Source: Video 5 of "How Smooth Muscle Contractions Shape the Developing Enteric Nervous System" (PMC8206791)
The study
The authors study the enteric nervous system of chicken and mouse embryos, the mesh of ganglia and connecting fibres in the gut wall, and ask how spontaneous contractions of the circular smooth muscle act on it during development.

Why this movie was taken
It is a live view of the mouse network during spontaneous contractions. An E16.5 jejunum, kept alive at 37°C in oxygenated medium, is held on a thin glass rod through its lumen so that it does not touch the dish. Green is YFP, expressed from a Cre reporter in neural crest-derived cells, here the myenteric plexus; muscle is unlabelled. In mouse, ganglia lie around the circumference and fibres run lengthwise. Single panel, ×10, spinning disk confocal, one plane only, so brightness can change when tissue moves out of focus. A title card comes first. Clock in min:sec, 00:30 at the end; methods state 1 Hz, but the frame count may suggest about 0.5 s per frame (unsure). Scale bar 100 µm.

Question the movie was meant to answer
Does the network change shape during spontaneous contractions, and if so where and in which directions?

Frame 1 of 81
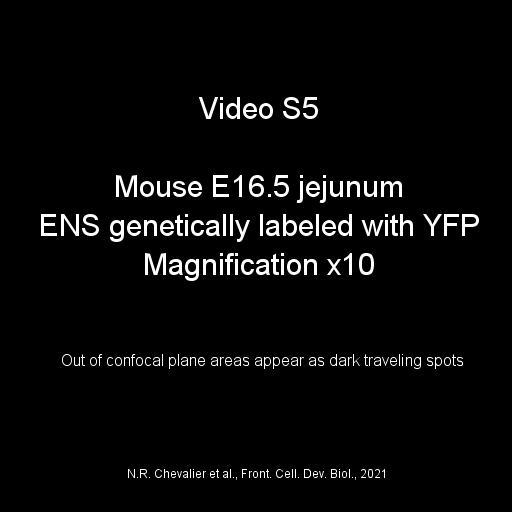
The enteric nervous system of an E16.5 mouse jejunum is the subject here, though only the title card is on screen, so nothing can yet be said about the network's resting shape or whether the muscle is active. From other work, neural crest cells have finished colonising the small intestine by this age and have gathered into myenteric ganglia, neurons and glial precursors joined by bundles of fibres, lying just outside the circular muscle. YFP marks this neural crest lineage, so the unlabelled muscle can be read only through how it moves the network.

Circular muscle at this stage is known to contract spontaneously: calcium rises spread from cell to cell, and the activity is thought to be largely myogenic, with neural control coming later. A contracting ring should shorten the wall around its circumference, squeezing ganglia along that direction. Because tissue hardly changes volume, the wall should also thicken or lengthen, perhaps spreading ganglia along the gut or pulling on the lengthwise fibres. The movie tests whether the network really deforms this way, or is merely carried along. The card warns that travelling dark spots are tissue leaving the confocal plane, so they may trace a passing contraction but do not mean YFP loss.

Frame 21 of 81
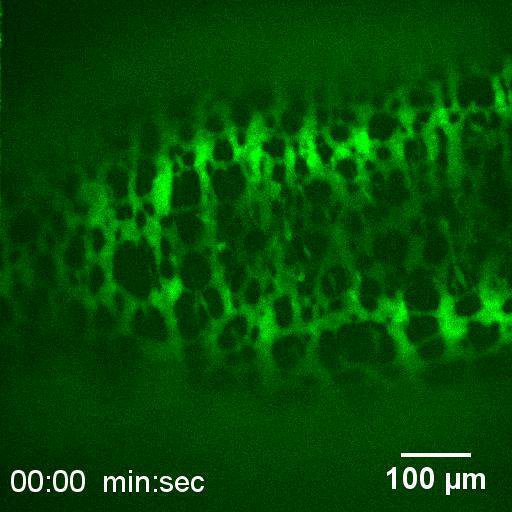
The enteric neural crest cells have built a continuous mesh around the jejunum, and this first live view (00:00) gives the shape against which any deformation must be judged. The gut runs lengthwise across the field. Thick YFP-rich strands, probably ganglia, run mostly around its circumference, while thinner bridges, probably fibre bundles, join some of them lengthwise. Between them lie rounded, YFP-free gaps, the largest about 60–80 µm across, where crest cells are absent and other wall tissue shows through as dark. Cell adhesion probably gathers the crest cells into these strands.

The plexus is brightest along both flanks and dimmer midway between them. One flat optical plane cutting a curved wall would do this, with the middle lying slightly off the plexus; a contraction already displacing the wall is another possibility. With one time point, neither muscle state nor strain can be read. The mesh gaps and strand spacing will be useful gauges.

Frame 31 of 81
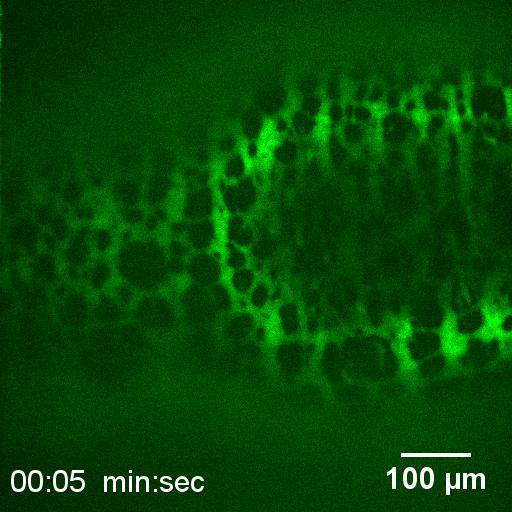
The circular muscle is probably contracting where the gut leaves the sharp plane, at the end away from the brightest flanks. There the plexus draws in toward the midline from both sides within a few seconds. From about 00:03 to 00:04 the largest crest-free gap shortens around the circumference, from about 84 to 65–70 µm. Its lengthwise size rises less, by roughly 5–10%, and only in the last second, so the network deforms rather than merely rides along; blur and tilt make these figures approximate.

The rest of the mesh is towed first one way, then the other. Between about 00:01.5 and 00:03.5, ganglia on both flanks slide some 15–20 µm toward the narrowing segment. They then slide back 15–25 µm in the last 1.5 s, so their net displacement is small, 0–16 µm. The new bright arc is not ganglia gathering: the strand bright at 00:00 has dimmed and its neighbour has come into focus. The next segment darkens centrally while its lower flank moves 20–25 µm outward, so its wall probably rises or bulges as its neighbour narrows, supporting the earlier optical-section reading. Tilting of the whole gut could contribute.

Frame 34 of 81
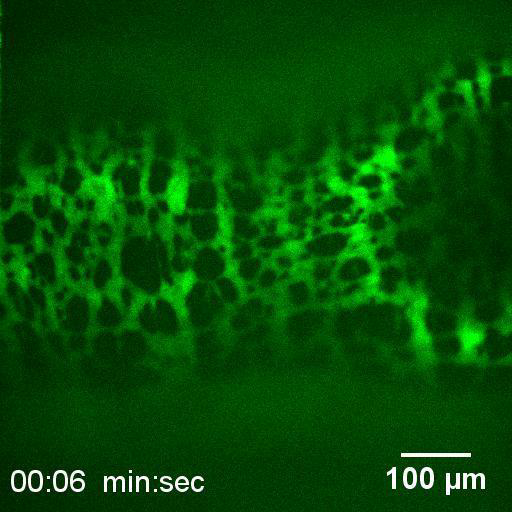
The circular muscle contraction has probably propagated lengthwise, with relaxation following behind it. The neighbouring segment that was dark at its centre now narrows: its flanks move toward the midline, and a large crest-free gap on one flank is carried inward roughly 55 µm and flattened. The ring of plexus in focus advances about 200 µm in 1–1.5 s, marking where the sloping wall crosses the plane rather than ganglia migrating.

Behind it, the first segment widens again and the largest gap regains its circumferential length, from about 65 to 85 µm, close to its starting shape. This supports an elastic, reversible strain. In the narrowed zone, many gaps are now oval lengthwise, but their earlier shapes were out of focus. Ganglia ahead shift about 20–25 µm farther along the gut, while a strand behind barely moves, so the network between them probably stretches lengthwise, with tilt a possible contributor. The still-dark centre farther along is probably wall that remains above the plane.

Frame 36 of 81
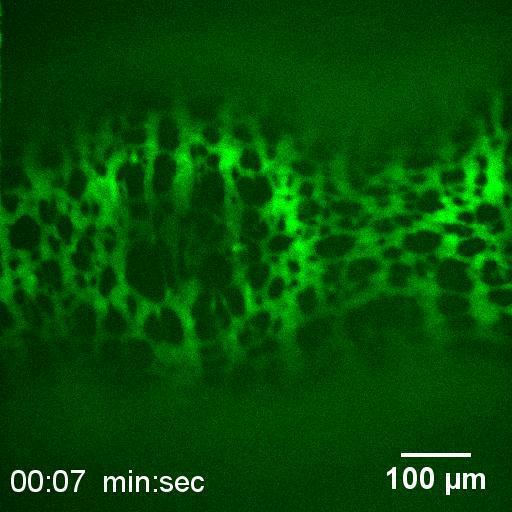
The circular muscle contraction has probably moved farther along the gut, with the wall relaxing behind it. At the leading edge, the flanks draw inward: a ganglion on one flank moves about 40 µm toward the midline, mostly in the first half of the interval. Plexus that was dark at the centre drops into the optical plane, and the in-focus front advances roughly 150 µm while the mesh itself shifts only about 10–15 µm.

Inside the narrowed zone, the gaps stay longer along the gut than around it. One that has been in focus throughout keeps its oval shape, about 60 by 35 µm, so its muscle is probably still holding tension or just starting to relax. Behind it, the flanks spread, gaps there lengthen around the circumference, and the centre darkens again as the rewidening wall probably rises above the plane. Mesh far behind also shifts about 10 µm, so this step looks more like shared towing, or sliding on the rod, than further lengthwise stretch there.

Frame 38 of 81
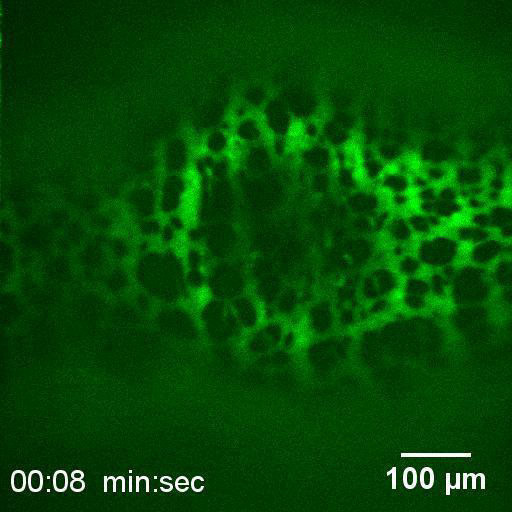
The circular muscle in the previously narrowed segment is now probably relaxing, and a second contraction may be starting at the end where the first began. Gaps in that segment lengthen around the circumference from about 30 to 40 µm while their lengthwise size hardly changes. This strengthens the case for reversible strain and suggests that the oval shape reflected held tension. The lower flank moves back outward by about 20–25 µm, and the dark centre spreads as the rewidening wall probably rises above the plane. At the far edge the plexus stays narrow, so the first contraction is probably leaving the field.

Behind the bulge, the flanks draw inward and the plexus dims, probably because the wall drops below the plane. The largest gap again shortens circumferentially, from about 90 to 70 µm, as it did in the first contraction; tilting could contribute. Tracked gaps throughout shift roughly 15–25 µm along the gut, so much of this motion is shared towing or sliding rather than local lengthwise stretch.

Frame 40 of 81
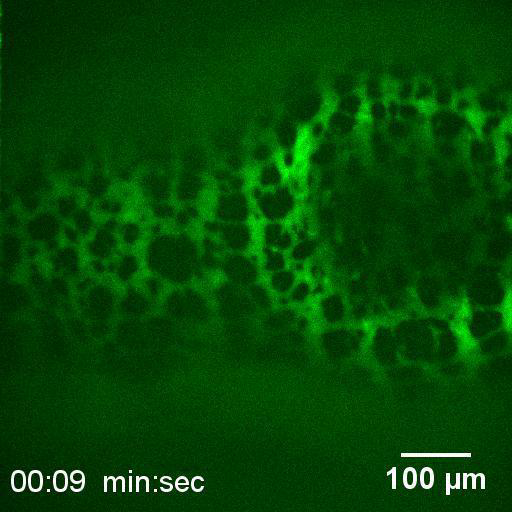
A second circular muscle contraction now appears to be travelling the same way as the first, a few seconds behind it. The plexus front in focus advances about 160 µm in roughly a second, similar to the first wave, while ganglia behind it shift only about 15–25 µm along the gut. On the upper flank, gaps just ahead of the old front move some 30 µm toward the midline, mostly in the second half of the interval. The largest crest-free gap stays shortened, near 70 µm around the circumference, so strain there is probably being held; farther behind, plexus returns to focus, perhaps as relaxation begins.

Ahead, muscle left by the first wave is relaxing: the upper flank spreads outward and the centre darkens as the wall probably rises above the plane. One gap there rounds from about 40 to 50–55 µm circumferentially before blurring out, again suggesting elastic recovery. Neighbouring strands near the front keep about 65 µm spacing, so clear lengthwise stretch is not evident there.

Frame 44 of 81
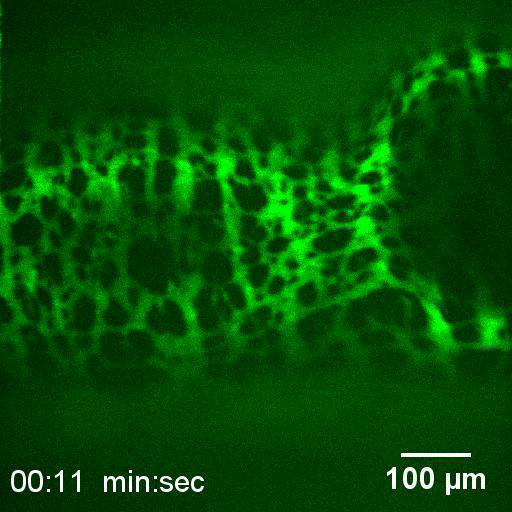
The second circular muscle contraction has probably moved farther along the gut, giving a constriction comparable to the first wave's. At the same place in the field, the in-focus width falls from about 310 to 215 µm. Crest-free gaps inside are ovals, about 60 by 35 µm, long axis along the gut, fitting circumferential squeeze; most emerged from the dark zone, so their relaxed shapes are unknown. The in-focus front advances about 100–120 µm in 2 s, only a third of its speed in the previous second.

Ahead, the upper flank swings outward about 80 µm, mostly early, perhaps because relaxing muscle is distended by displaced luminal fluid. The lower flank first moves outward, then is drawn inward and back.

Behind, relaxation is probably under way: the largest gap regains circumferential length, from about 70 to 80 µm, and its centre dims. The mesh shifts 25–40 µm opposite to the wave's travel, mostly late, while strand spacing stays near 65 µm, so this is largely shared towing or sliding rather than lengthwise stretch.

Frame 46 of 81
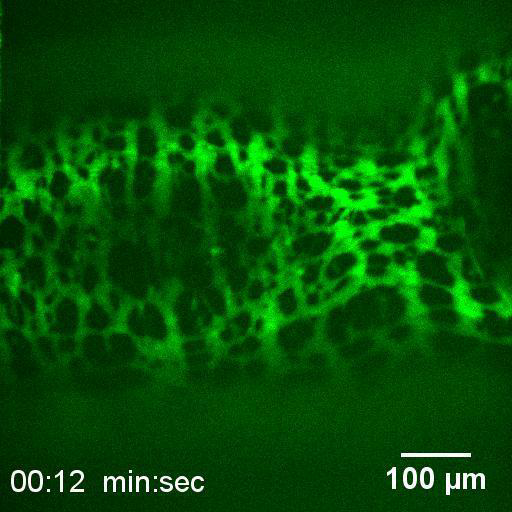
The second circular muscle contraction has probably advanced into the segment that was distended a second ago. Both flanks there reverse and draw inward: a ganglion on the upper flank moves about 40 µm toward the midline and one on the lower flank about 35 µm, mostly in the later half. The in-focus front advances roughly 90 µm.

The network is also squeezed around the circumference at this edge. Two bright ganglia come closer, from about 105 to 90 µm apart, mostly early, and a gap just brought into focus is oval, about 55 by 30 µm, long axis along the gut. An older oval farther back stays near 55 by 33 µm, so its strain is probably still held.

Behind, the upper flank moves about 15 µm outward and the centre darkens, consistent with relaxation. The mesh keeps sliding against the wave, by 20–25 µm far behind and 30–40 µm near the front, suggesting slight lengthwise shortening between them rather than stretch.

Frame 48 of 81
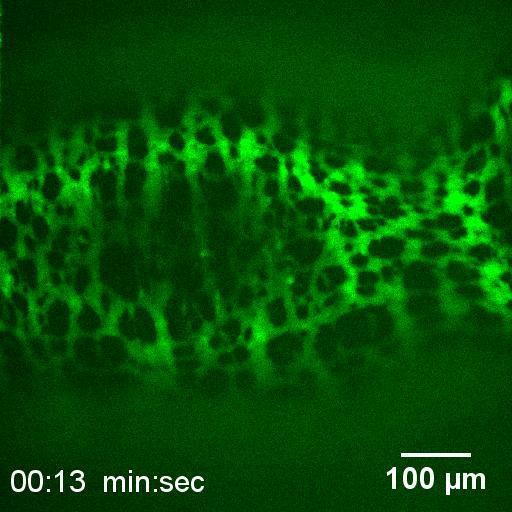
The second circular muscle contraction is probably still closing the segment that had ballooned, now near the far edge of the field. At one level there, the in-focus width falls from about 375 to 235 µm, mainly because the upper flank sweeps inward. The in-focus front advances roughly 70 µm. On the lower flank, the bright ganglion dims as its neighbour comes into focus, so YFP-positive cells are not migrating with the wave.

Just behind, the muscle is probably beginning to let go: the tracked oval gap lengthens slightly around the circumference, from about 29 to 33 µm, and shortens along the gut from about 56 to 51 µm. The mesh around it does the same, widening circumferentially by 10–15%. The gap also moves about 20 µm toward the lower flank as that flank shifts outward, so bending or rolling of the gut probably adds to this.

Farther back, the dark centre spreads toward the constriction, consistent with relaxation. The mesh slides against the wave by about 10 µm far behind and 15–20 µm nearer the constriction, suggesting again at most slight lengthwise shortening between them.

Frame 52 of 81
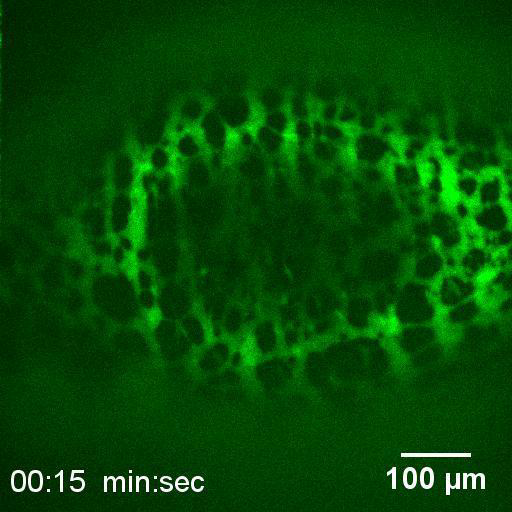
The circular muscle in the second constriction is now probably relaxing, and a third contraction appears to be starting where the first two began, about 6–7 s after the second. Near the former constriction, the in-focus width grows from about 270 to 370 µm. The tracked oval gap lengthens around the circumference from about 30 to 40 µm, reaching perhaps 50 µm as it blurs, while staying near 55 µm along the gut. A neighbouring gap rounds from about 40 by 20 to nearly 40 by 40 µm. This recovery in sharp plexus strengthens the case for elastic, mainly circumferential strain. The lower-flank ganglion moves about 45 µm outward, and the dark centre spreads some 130 µm, mostly late, as the wall probably rises.

At the other end, the flanks draw inward and the plexus dims in the last second. The largest gap shortens again, from about 80 to 70 µm. Luminal fluid squeezed from that end may help distend the middle, though tilting could contribute.

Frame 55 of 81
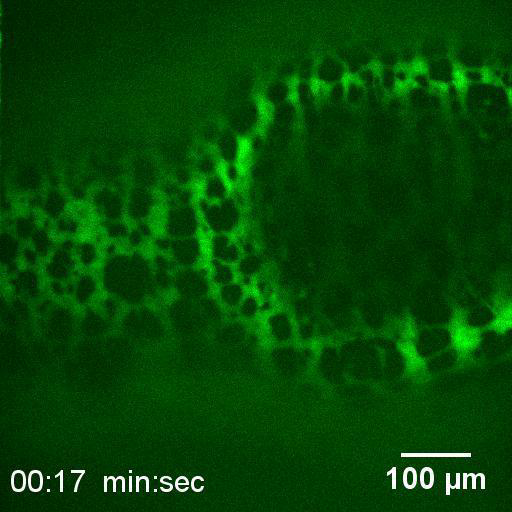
A third circular muscle contraction is probably travelling the same way as the first two, while the segment gripped by the second relaxes and balloons. Ballooning comes first: at the far end the sharp plexus vanishes from the centre within about half a second, and the upper flank sweeps more than 100 µm outward. Displaced luminal fluid may be stretching relaxed muscle there. The lower flank barely moves outward, so bending or rolling of the gut probably adds to the asymmetry.

Then the in-focus front advances about 155 µm, nearly all in the last second, as successive strands enter the plane. The largest gap stays near 65–70 µm around the circumference, consistent with held strain.

The mesh shifts 15–30 µm along the gut. Two lower-flank ganglia are carried with it and stay about 75 µm apart, changing by no more than about 5%, so the thin fibre joining them shows no clear lengthwise stretch even as the wall balloons.

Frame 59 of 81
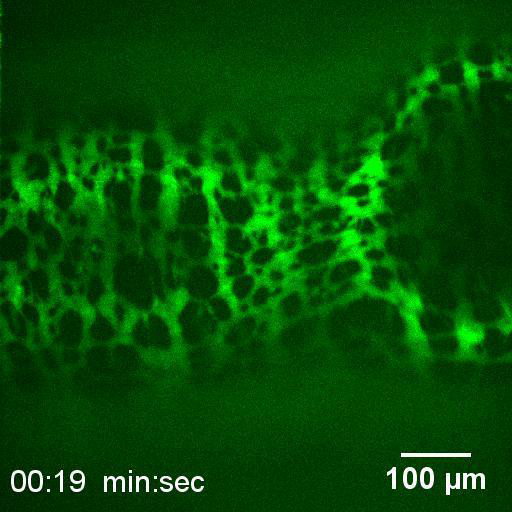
The third circular muscle contraction has probably swept into the segment that ballooned a moment ago, with relaxation following behind. The in-focus front advances steadily, about 195 µm in 2 s, while tracked mesh shifts only about 10–20 µm in the same direction, so the contraction is travelling through a wall that largely stays put. At the new constriction the upper flank comes inward by about 120 µm and a lower-flank ganglion by only about 35–40 µm, again suggesting added bending or rolling.

Crest-free gaps emerging there are ovals, the clearest about 60 by 33 µm along the gut and unchanged over the last second, so tension is probably held.

Behind, the largest gap lengthens around the circumference from about 68 to 78 µm while its lengthwise size hardly changes, so its recovery is real but not yet complete. The centre dims as the flanks sharpen. This third recovery strengthens the case for reversible, mainly circumferential strain. The two lower-flank ganglia keep nearly the same spacing, so the joining fibre shows no clear stretch.

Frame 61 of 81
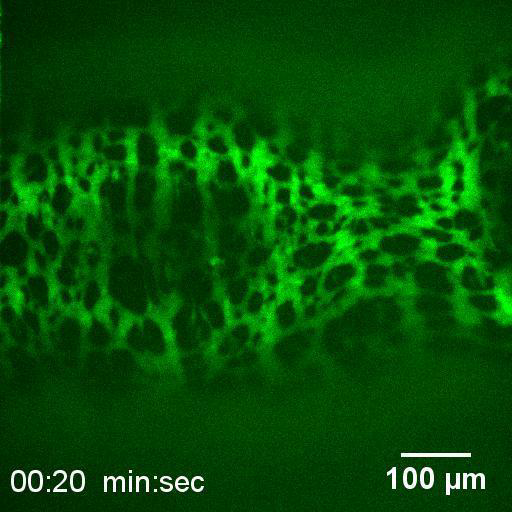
The third circular muscle contraction has probably moved on steadily into the ballooned segment, and here it visibly squeezes the network. A crest-free gap just ahead of the constriction, dim but traceable at first, shortens around the circumference from about 40 to 30 µm while staying near 55 µm lengthwise. Its neighbour farther along goes from nearly round to flattened, about 55 to 45 µm around the circumference, in the later half. This fills a hole in earlier notes, where the ovals' pre-squeeze shapes were unknown, although slope could exaggerate the change.

The in-focus front advances about 130 µm in a second, and the upper flank draws inward by roughly 100 µm, while the mesh near the older ovals slips only 5–10 µm the opposite way. Strain there is probably still held, near 55 by 33 µm.

Behind, the upper flank moves about 15–20 µm outward and the dark centre spreads toward the constriction, consistent with relaxation closely following contraction; the largest gap lengthens a little further, to just over 80 µm around the circumference, completing its recovery.

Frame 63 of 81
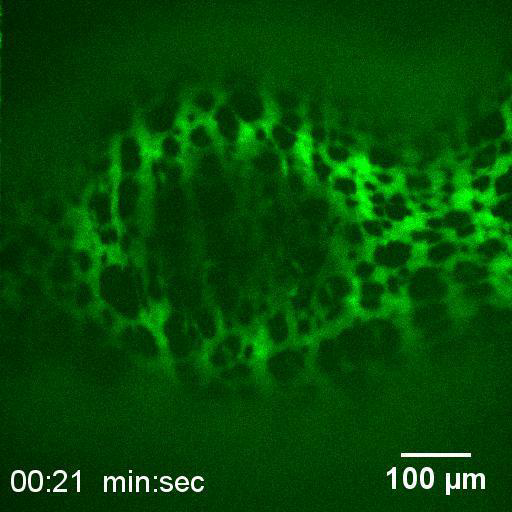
The segment gripped by the third circular muscle contraction is now probably relaxing and ballooning, while a fourth appears to be starting where the others began, 5–6 s after the third. The dark centre spreads about 120 µm along the gut, mostly in the later half, and a ganglion on the upper flank moves some 35 µm outward. An oval gap that stays in focus behind the constriction rounds from about 60 by 33 to 53 by 39 µm, so here circumferential recovery comes with slight lengthwise shortening.

The third contraction is still closing the far edge: the upper flank keeps drawing inward, and the bright lower-flank ganglion moves about 40 µm toward the midline.

At the starting end, plexus dims and the flanks draw in, mainly late. The squeeze reaches the largest gap in the last half second, shortening it around the circumference from about 84 to 75 µm. Luminal fluid caught between two constrictions may help swell the middle. The mesh there slides 15–25 µm toward the new contraction, probably towed by it.

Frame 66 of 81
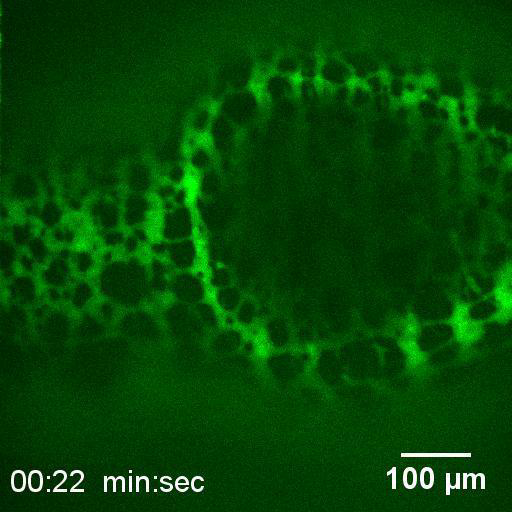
The fourth circular muscle contraction is probably travelling along the usual path, while the middle of the gut balloons to its fullest yet and the third contraction releases at the far edge. Release comes first. Within about half a second, flattened gaps there look rounder before blurring out, and over the interval the dark centre spreads more than 200 µm as the wall probably rises above the plane. The upper flank swings outward by over 100 µm; the lower-flank ganglia shift far less, again suggesting added bending or rolling. Luminal fluid pushed ahead of the new contraction may stretch this relaxed wall.

At the starting end, strain deepens: the largest gap shortens around the circumference from about 75 to 64 µm and widens lengthwise by only about 5–10%, with little net drift along the gut. This repeats the first contraction's deformation. The in-focus front advances about 100 µm, mostly late. Two lower-flank ganglia remain about 80 µm apart, so ballooning brings no evident lengthwise stretch there.

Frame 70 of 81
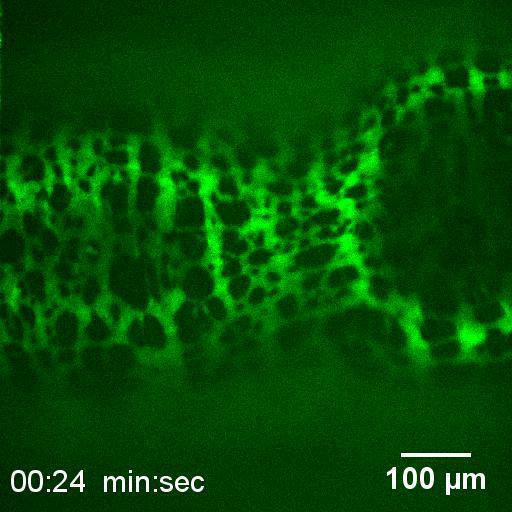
The fourth circular muscle contraction has probably swept into the ballooned segment, with relaxation close behind. The in-focus front advances about 235 µm in 2 s, while strands behind it shift only 15–20 µm the same way. At the new constriction, the in-focus width falls from about 390 to 210 µm; the upper flank again does most of the moving. Gaps emerging there are ovals, the clearest about 60 by 33 µm along the gut and little changed in the last half second, so tension is probably held.

The mesh between two ganglionated strands undergoes much of a cycle in sharp focus: it shortens around the circumference by about 10% early and then begins to recover, while lengthening by only about 5% along the gut. The strands keep 63–66 µm spacing, so the bridging fibres show at most slight stretch.

Farther back, flanks spread and the centre dims. The largest gap and the mesh around it steadily lengthen around the circumference by about 20%, the gap from about 64 to 76 µm, with no measurable change along the gut. This fourth reversal supports elastic, mainly circumferential strain.

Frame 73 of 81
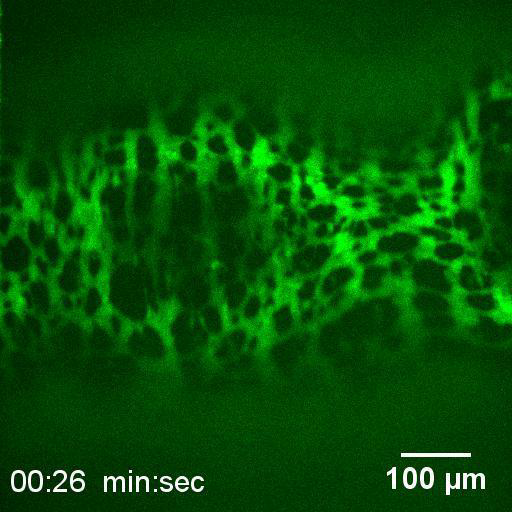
The fourth circular muscle contraction has probably closed the segment that ballooned ahead of it, while a fifth appears to start at the usual end, about 5 s after the fourth. The in-focus front advances roughly 150 µm, mostly in the last second. Near the far edge the upper flank comes inward by more than 100 µm, and the bright lower-flank ganglion by about 35–40 µm, dimming as its neighbour sharpens.

Just behind, muscle is probably starting to relax: the mesh around one oval gap lengthens by about 15% around the circumference in the last half second without changing along the gut, while a newly exposed oval farther along stays near 58 by 30 µm. Thus neighbouring stretches of network hold different circumferential strains at once. The mesh slips only 5–10 µm against the wave, with no clear lengthwise stretch.

At the starting end, the upper flank draws in about 25 µm late and a strand sharpens across the midline. The largest gap remains near 80–85 µm, so the new squeeze has not reached it. Between the constrictions, the upper flank bulges and the dark centre spreads, perhaps from trapped luminal fluid.

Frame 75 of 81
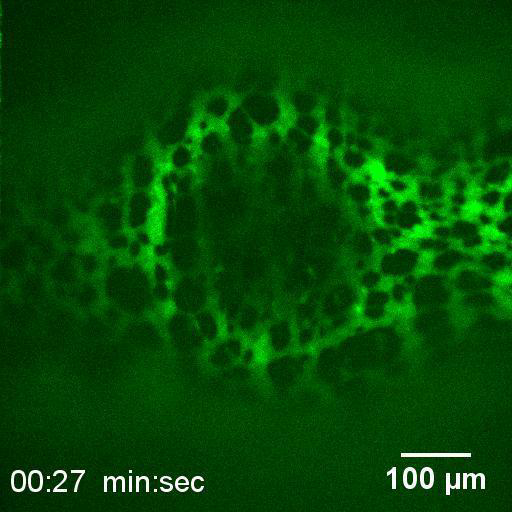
The fifth circular muscle contraction has now probably taken hold at the starting end, while the segment between it and the departing fourth contraction relaxes and balloons. At the starting end the flanks draw in and the plexus dims, mostly early. The squeeze has reached the largest gap, which shortens around the circumference from about 82 to 66 µm while changing little along the gut and hardly drifting, so the same place has now been squeezed repeatedly. The strand beside it comes into focus.

An upper-flank ganglion in the middle is carried about 65 µm outward as the dark centre spreads, perhaps under pressure from luminal fluid. At its border, the tracked oval gap rounds steadily from about 59 by 33 to 53 by 40 µm, while moving about 30 µm toward the lower flank. Farther along, flattened gaps reach the field's edge, where the fourth contraction is probably leaving.

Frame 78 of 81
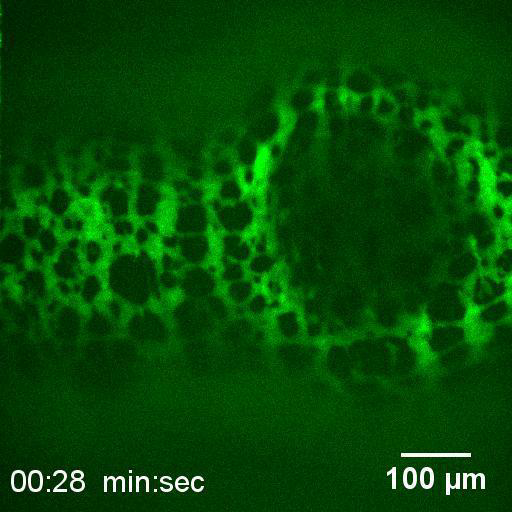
The fifth circular muscle contraction has probably swept on toward the ballooned segment, while the fourth releases at the far edge. The in-focus front advances about 150 µm, in two steps, as successive strands enter the plane; a strand at the starting end shifts only about 10 µm, so the contraction again outruns the ganglia. Near the front, the upper flank draws inward about 70 µm and a lower-flank ganglion about 30 µm.

At the far edge, a flattened gap rounds steadily, from about 45 by 26 to 40 by 36 µm, before its border blurs, again favouring mainly circumferential recovery. The upper flank there swings outward by some 80–100 µm, the lower-flank ganglion only about 20 µm, and the dark centre spreads as the wall probably rises, perhaps distended by luminal fluid.

At the starting end, plexus returns to focus late and the largest gap lengthens around the circumference from about 65 to 74 µm, suggesting that relaxation has begun.

